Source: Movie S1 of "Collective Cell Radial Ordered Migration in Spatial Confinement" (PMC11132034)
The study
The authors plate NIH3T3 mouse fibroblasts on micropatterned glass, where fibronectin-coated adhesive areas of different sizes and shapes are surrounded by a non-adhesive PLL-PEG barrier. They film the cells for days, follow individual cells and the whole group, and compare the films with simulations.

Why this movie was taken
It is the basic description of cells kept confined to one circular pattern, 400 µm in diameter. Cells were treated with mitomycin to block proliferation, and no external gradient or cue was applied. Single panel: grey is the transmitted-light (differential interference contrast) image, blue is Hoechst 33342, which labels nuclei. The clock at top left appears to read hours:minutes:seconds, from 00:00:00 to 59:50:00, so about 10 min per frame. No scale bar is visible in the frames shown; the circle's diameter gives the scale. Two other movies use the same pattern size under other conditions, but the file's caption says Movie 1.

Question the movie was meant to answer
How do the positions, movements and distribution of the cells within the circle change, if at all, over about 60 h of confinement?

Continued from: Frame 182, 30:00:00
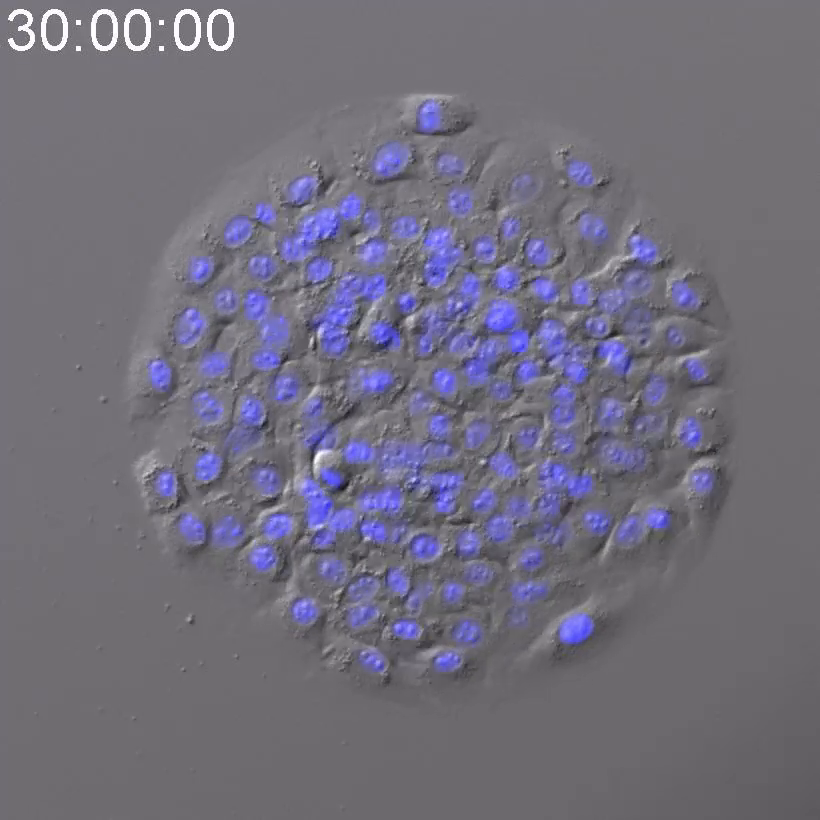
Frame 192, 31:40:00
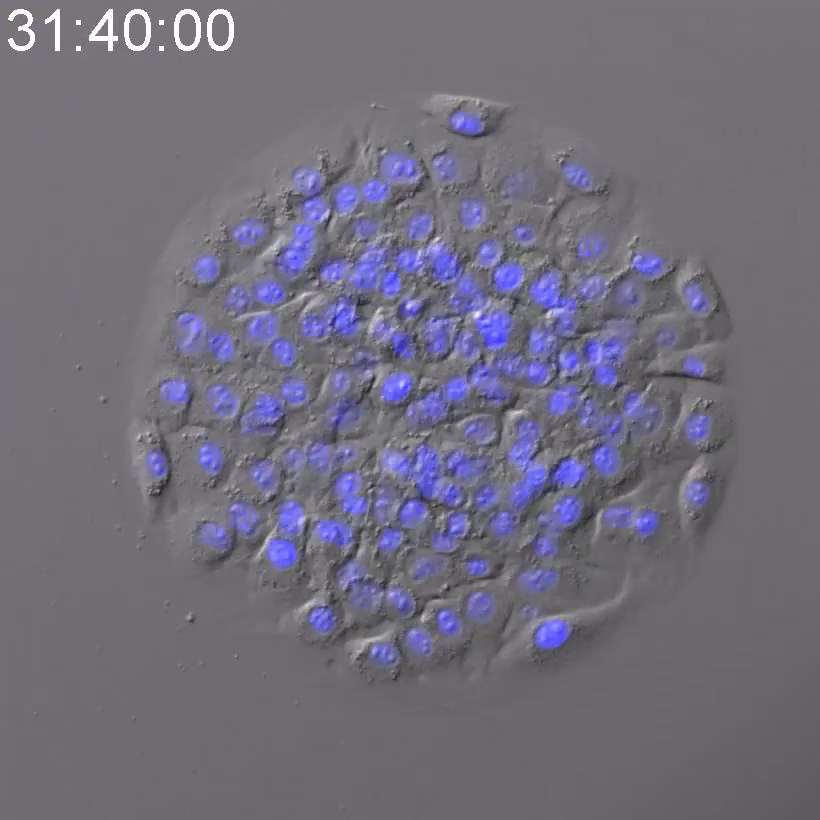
The dividing fibroblast left of centre completes mitosis, settling the question I left open about arrest or death. Its single Hoechst bar becomes two separated masses by 30:20 as the sphere indents, and by 30:30 it is a two-lobed body. Spindle forces probably drew the chromosomes apart and an actomyosin ring pinched between them. By 30:50 the rounded form is gone, so the daughters have probably respread, though neighbouring nuclei hide which are theirs. This cell too escaped the mitomycin block; how much division adds to density is unknown.

Edge cells keep using the barrier as a track, without a shared rotation. The top cell slides roughly 25 µm toward the right after 30:40, and the large-nucleus cell about 10 µm toward the bottom, trailing a drawn-out ridge. At the left rim, the compact cell stretches into a spindle along the border by 31:10.

The core is now plain: the inner quarter of the area holds about 42% of nuclei and the outermost quarter about 4%. The centre, once sparse, has become denser than the middle zone around it, so the peak of crowding has itself moved inward.

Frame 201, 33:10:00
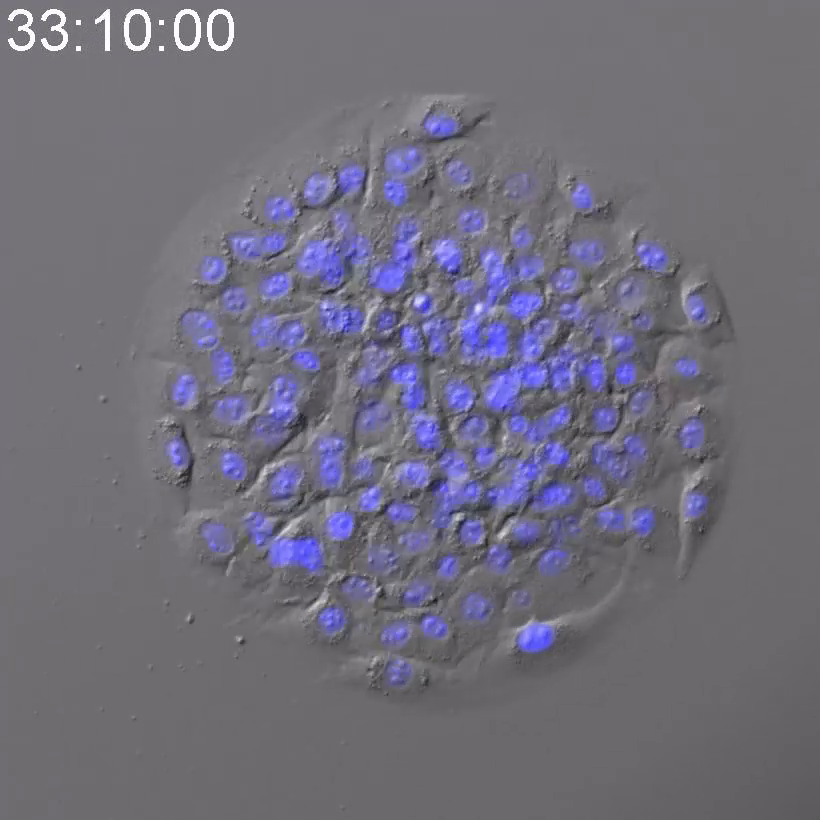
The fibroblasts keep drawing together in the interior while those at the rim remain spread out. Nuclei overlap in denser clumps above and right of centre, some sharp and others dim, suggesting cells at more than one height. Left of centre, from about 32:10, nuclei thin out around a broad, smooth lamella flanked by long ridges. Contractile cells bunching under tension could do both, though crawling together would look similar.

Edge behaviour is still individual and reversible. The top cell turns back and slides roughly 15–20 µm left, the large-nucleus cell creeps about 10 µm toward the bottom, and the left-rim spindle shortens and moves about 15 µm inward. Another cell at the bottom moves outward a similar distance, so there is no uniform inward flow.

A small, compact, bright Hoechst body just above the centre persists through this whole interval without splitting. Even these 90 minutes are long for metaphase, so it is probably a dying cell with condensed chromatin, although mitotic arrest remains possible.

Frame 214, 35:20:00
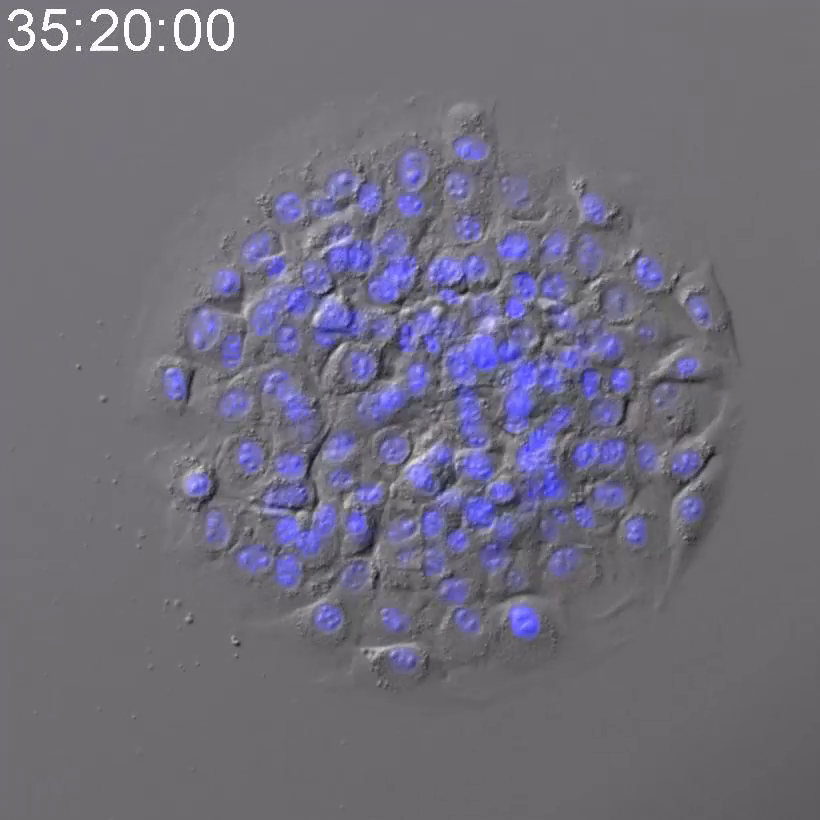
The fibroblasts keep packing into the interior, and the last edge cells follow. The top cell moves about 20 µm right and 15 µm inward, still reaching a blunt lobe toward the rim, and the large-nucleus and bottom cells shift about 10 µm inward. The left-rim spindle backs in about 20 µm and rounds up by 34:40. Only about 1% of nuclei now lie in the outermost quarter of the area. Contractile pulling by connected neighbours or separate polarised crawling could explain this. The inward bias is not uniform, since another left-rim cell edges outward.

Left of centre, the long ridges dissolve by about 34:10, and nuclei spread into the smooth lamella, so that thinning was temporary. Nuclei right of centre instead overlap in an elongated clump, with thin, nucleus-poor lamellae toward the border.

The compact Hoechst body above the centre fades to a small refractile remnant without splitting, which favours death over mitotic arrest. Lower left of centre, a cell does divide: it is a sphere with a bar of condensed chromatin by 34:00–34:10, its Hoechst signal becomes two masses at 34:20, and these lie apart as the cell flattens at 34:30.

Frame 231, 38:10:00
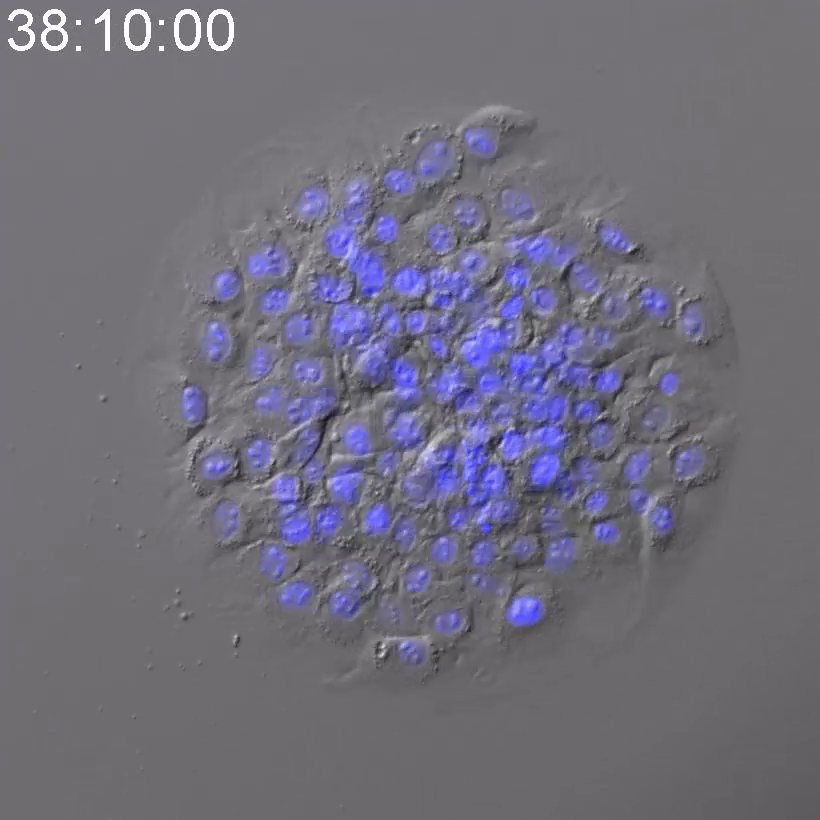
The fibroblasts draw further inward from several sides of the disc. The inner quarter of the area rises from about 42% to 48% of nuclei. At the left rim, the rounded cell reattaches and flattens while moving about 15 µm inward, and its upper neighbour moves in about 10 µm, mostly by 35:50. The lower-right rim cell backs in about 20 µm more steadily, trailing a long ridge. Such a tail suggests its rear stays anchored while the cell body is pulled or crawls inward.

The top cell instead spreads a crescent-shaped lamella along the barrier, so protrusive edge behaviour persists and the contraction is not uniform. Thin lamellae still cover much of the nucleus-poor border, meaning nuclei are withdrawing more than the adhesive area is being abandoned.

Right of centre, the elongated clump breaks up into a broader crowd with continued neighbour exchange. Just below the centre, Hoechst signal breaks into small bright specks from about 37:10, probably a fragmenting apoptotic nucleus, although overlapping nuclei obscure it.

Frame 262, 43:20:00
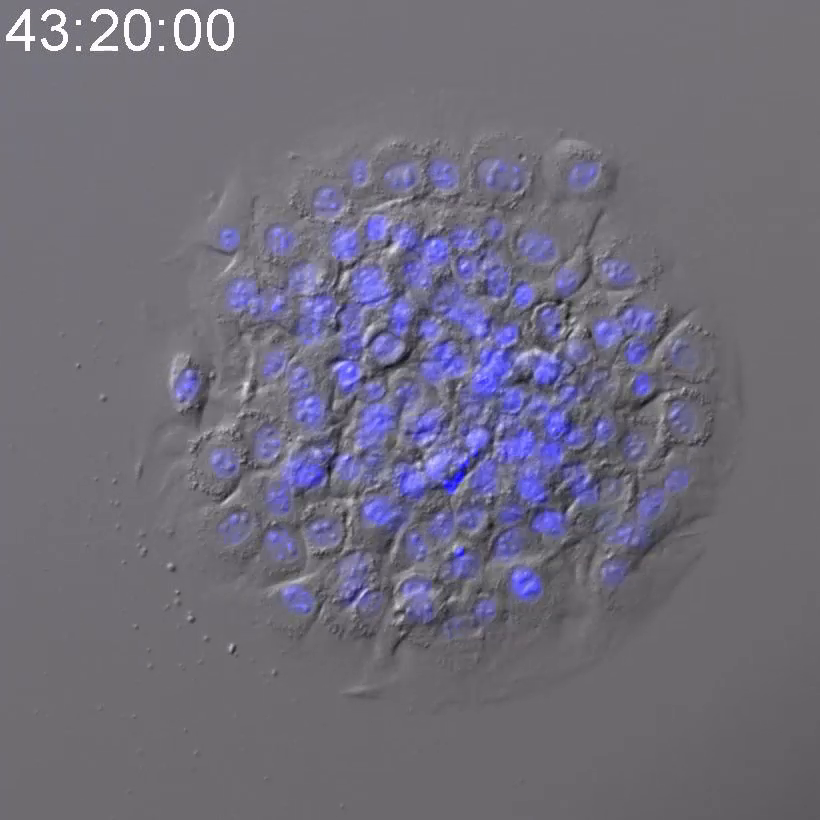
The fibroblasts are now sorting into a packed, overlapping core and a thin outer file. Along the top, border cells flatten into a single row, set off from the crowded interior by an arc-shaped ridge, perhaps a contractile seam. Several of these cells drift the same way: the leading top cell slides roughly 70 µm clockwise and neighbours behind it about 30–45 µm. That is the clearest shared edge movement so far, but it is local, since the right-rim cells largely hold position.

Elsewhere a slower inward shift continues. The large-nucleus cell backs in about 18 µm, and the lowest nuclei withdraw, leaving ridged lamella behind. At the left rim, one cell instead stays outside and becomes compact as its neighbours draw away.

Inside, sharply outlined and refractile cells appear raised, suggesting layering. A sphere at the upper left from 39:40 becomes two refractile lobes at 40:20 and then flattens, so it probably divided, though neighbouring nuclei blur its chromosomes. Below the centre, the Hoechst specks gather into a dense streak that persists, strengthening the case for a dead nucleus.

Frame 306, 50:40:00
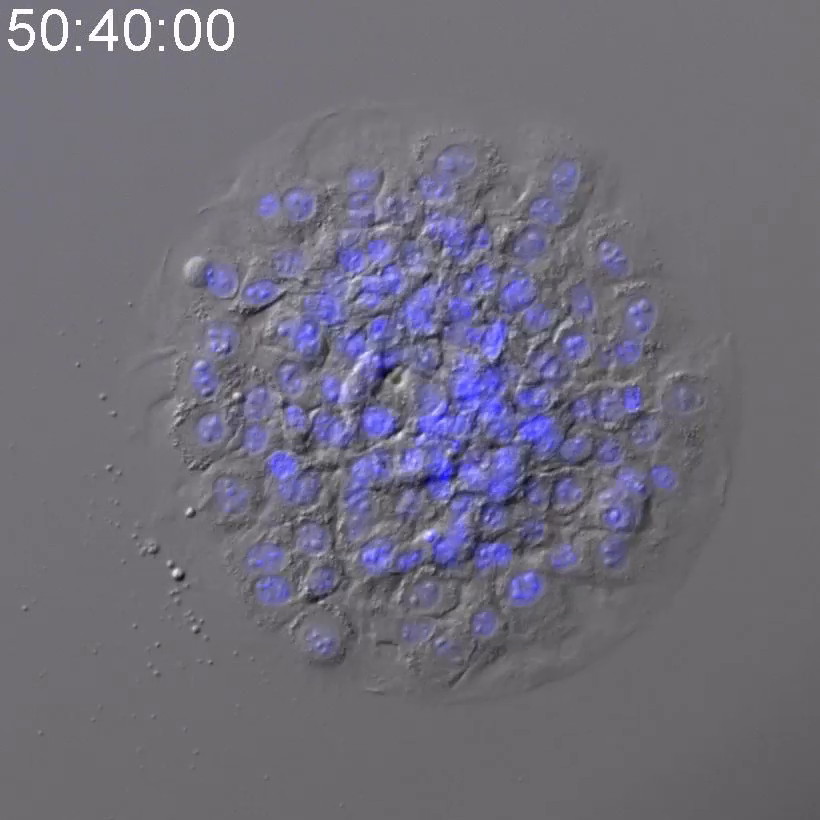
The fibroblasts keep a crowded, overlapping core inside a thin, nucleus-poor border, but the outer file does not last. The ridge setting off the top cells fades by about 45:50 and the row then loosens into staggered nuclei, so my "sorting" into a separate file was a passing arrangement. Beyond them, smooth lamellae still reach the barrier at the upper left and lower right. Adhesion and protrusion probably hold this fringe while cell bodies gather inward.

The outermost nuclei show little further net withdrawal, and the large-nucleus cell hardly moves. The compact left-rim cell respreads among its neighbours around 47:00, while a lower-left cell moves out toward the barrier, so edge and interior still exchange.

Right of centre, nuclei overlap in a dense column. Refractile cells near the centre, brightest at 48:10–49:30, suggest layering as crowding lifts cells. The Hoechst streak breaks up and blurs, consistent with a dead nucleus being dispersed or engulfed. A smooth, Hoechst-negative sphere beside an upper-left cell is probably a bleb.

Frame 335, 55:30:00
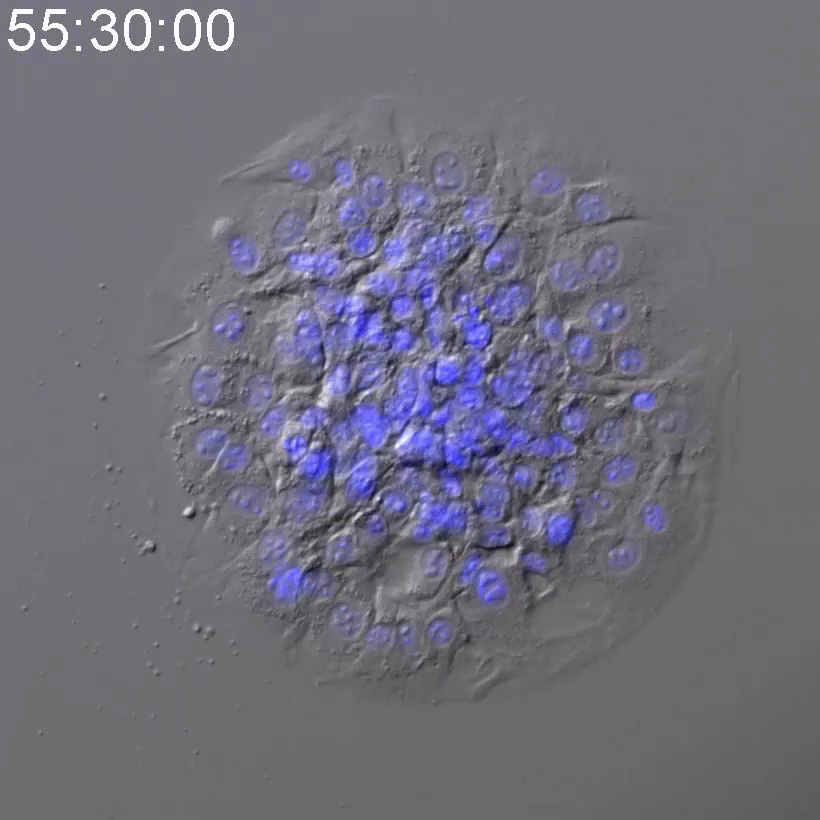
The fibroblasts hold a packed core inside a thin lamellar fringe and keep rearranging within it. The hole near the centre closes by about 52:20, and the dense column right of centre breaks up as nuclei regroup into a broader core reaching farther left. Overlapping nuclei and refractile cells persist there, so crowding probably still favours layering.

Radial ridges now run from the core to the border at the left and right, and the upper-left edge stretches into a straight chord by 55:30. Contractile cells pulling against anchored fringe adhesions would produce this, although force is not measured. Near the bottom, nuclei part after about 53:50 around a smooth lamella, so the core is not tightening evenly.

Edge movement stays mixed: an upper-left cell slides roughly 30 µm clockwise and a right-rim cell about 25 µm, mostly after 53:50, while a bottom cell moves about 20 µm inward. The Hoechst-negative sphere fades and later reappears beside its moving cell, consistent with blebbing.

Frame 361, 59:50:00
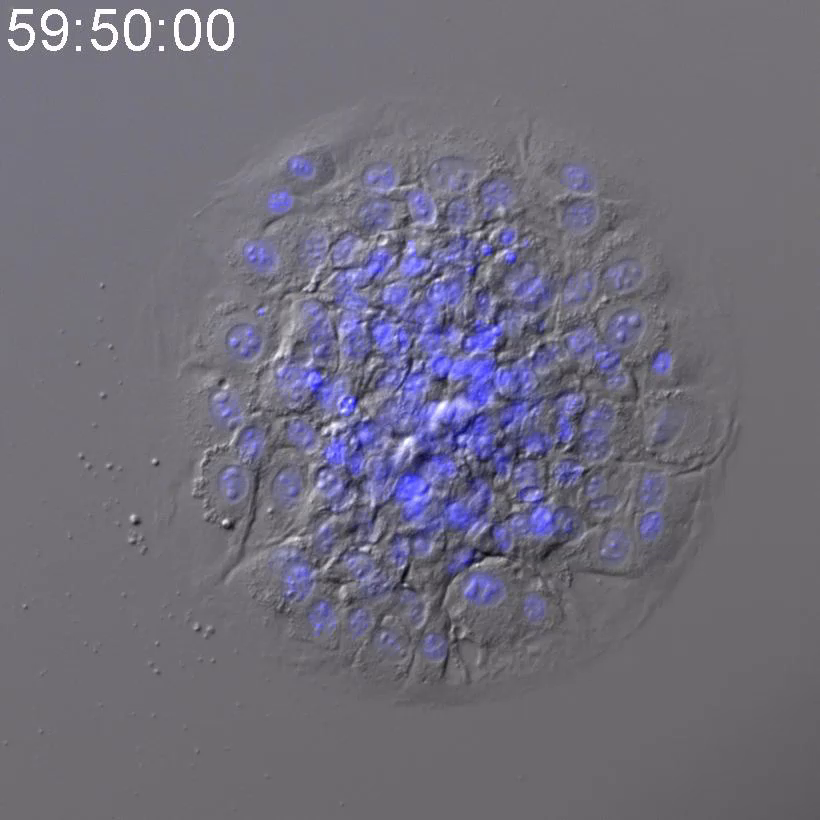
The fibroblasts end the 60 hours with a crowded, overlapping core inside a thin lamellar fringe, still exchanging positions. Over the whole film, the inner quarter of the area has gone from about 29% to 53% of nuclei and the outermost quarter from 18% to 1%, without a lasting rim ring or shared rotation. Near the bottom, the gap closes by about 57:40, then a cell with a large nucleus flattens there, so the loosening was temporary. The straight upper-left edge rounds out again, probably as lamellipodia re-advance.

Two upper-left rim cells slide roughly 25 µm counterclockwise, and a right-rim cell about 30 µm, mostly by 57:40, while others barely move or drift differently.

Refractile cells near the centre shift but persist, supporting layering, though no depth was measured. At the core's upper left, a sphere at 57:00 becomes two refractile lobes at 57:20 and flattens by 57:40, so it probably divided even this late, though crowded nuclei hide its chromosomes. Small, bright Hoechst specks at the core's upper right and a compact lobed body at its left probably mark dying cells, so loss as well as movement may shape local density.

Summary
Fibroblasts move by Rac-driven protrusion, integrin grip on fibronectin and actomyosin retraction, none of which is imaged directly here. PLL-PEG denies them grip beyond the disc, so edge cells stop, turn or slide along it. At 00:00 the cells are scattered in patches. They spread and polarise by 03:30, and by about 09:50 form a nearly confluent sheet. At 11:00 the outermost quarter of the area holds its even share, about 25% of nuclei. From then on this share falls steadily on all sides: 15% at 19:30, 8% at 24:40, 6% at 28:30, about 4% at 31:40 and 1% by 35:20. Until about 25:00 the edge also tears open, sometimes within 10 minutes, and heals. Nuclei are first densest about halfway to two-thirds of the way out, and this peak then moves to the centre. The inner quarter of the area rises from 22% of nuclei at 11:00 to 42% at 31:40, 48% at 38:10 and 53% at 59:50. After about 40:00 inward drift slows and the core mainly rearranges inside a thin lamellar fringe. Contractile pulling by connected cells could drive the gathering, but inward crawling, unequal spreading and cell death could also contribute.

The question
The distribution changes from patchy (00:00), through a nearly even sheet (11:00), to a crowded centre with a sparse border, already clear by 28:30–31:40 and strongest at 59:50. Individual cells keep moving throughout: they swap neighbours inside, and edge cells slide both ways along the barrier. Inward drift is only about 1–3 µm/h at its height, much slower than the cells' back-and-forth movement, so it is a bias and not a uniform flow. There is no lasting rim ring or disc-wide rotation. Overlapping nuclei prevent full tracking, and late counts are too low.

This disc alone cannot show the cause. The paper's 1200 µm disc also thins at the edge and fills at the centre. Its Ca2+-free film keeps cells spread evenly to the edge for 60 h, pointing to calcium-dependent contacts, probably cadherins, although calcium has other roles. With medium stirring the centre still fills but the edge empties less. These are single films. In patterned rat embryonic fibroblasts, contractility and cell-cell adhesion are both needed for a related radial organisation, whereas 3T3 cells there lacked clear junctions [PMC8478414].

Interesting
Several fibroblasts divide despite mitomycin. I saw separating chromosome masses in five cells (about 15:40, 17:20, 17:40–18:10, 30:20 and 34:20) and probable divisions at 20:00, 40:20 and 57:20. I am confident of the five. Detected nuclei are similar at the start and at 28:30, near 150, so division probably adds little to the gathering. Incomplete block or recovery from DNA damage could explain it; EdU labelling and a dose series would test this.

Cell bodies withdraw from the border while lamellae still cover most of it. At 59:50 many outer cells are broadly spread with large, pale nuclei, unlike the crowded core. The contrast is clear; that anchored edge cells hold tension against the core is a guess. Traction microscopy, paxillin and phospho-myosin staining, and blebbistatin or laser cuts could test it.

The core probably becomes multilayered, and some cells there probably die, given its refractile cells and small, bright Hoechst bodies. I am moderately sure of both. Crowding could lift cells or promote death, though mitomycin or Hoechst illumination could also be toxic. Confocal stacks with a caspase-3 reporter, at several densities and with drug-free and unilluminated controls, would separate these.

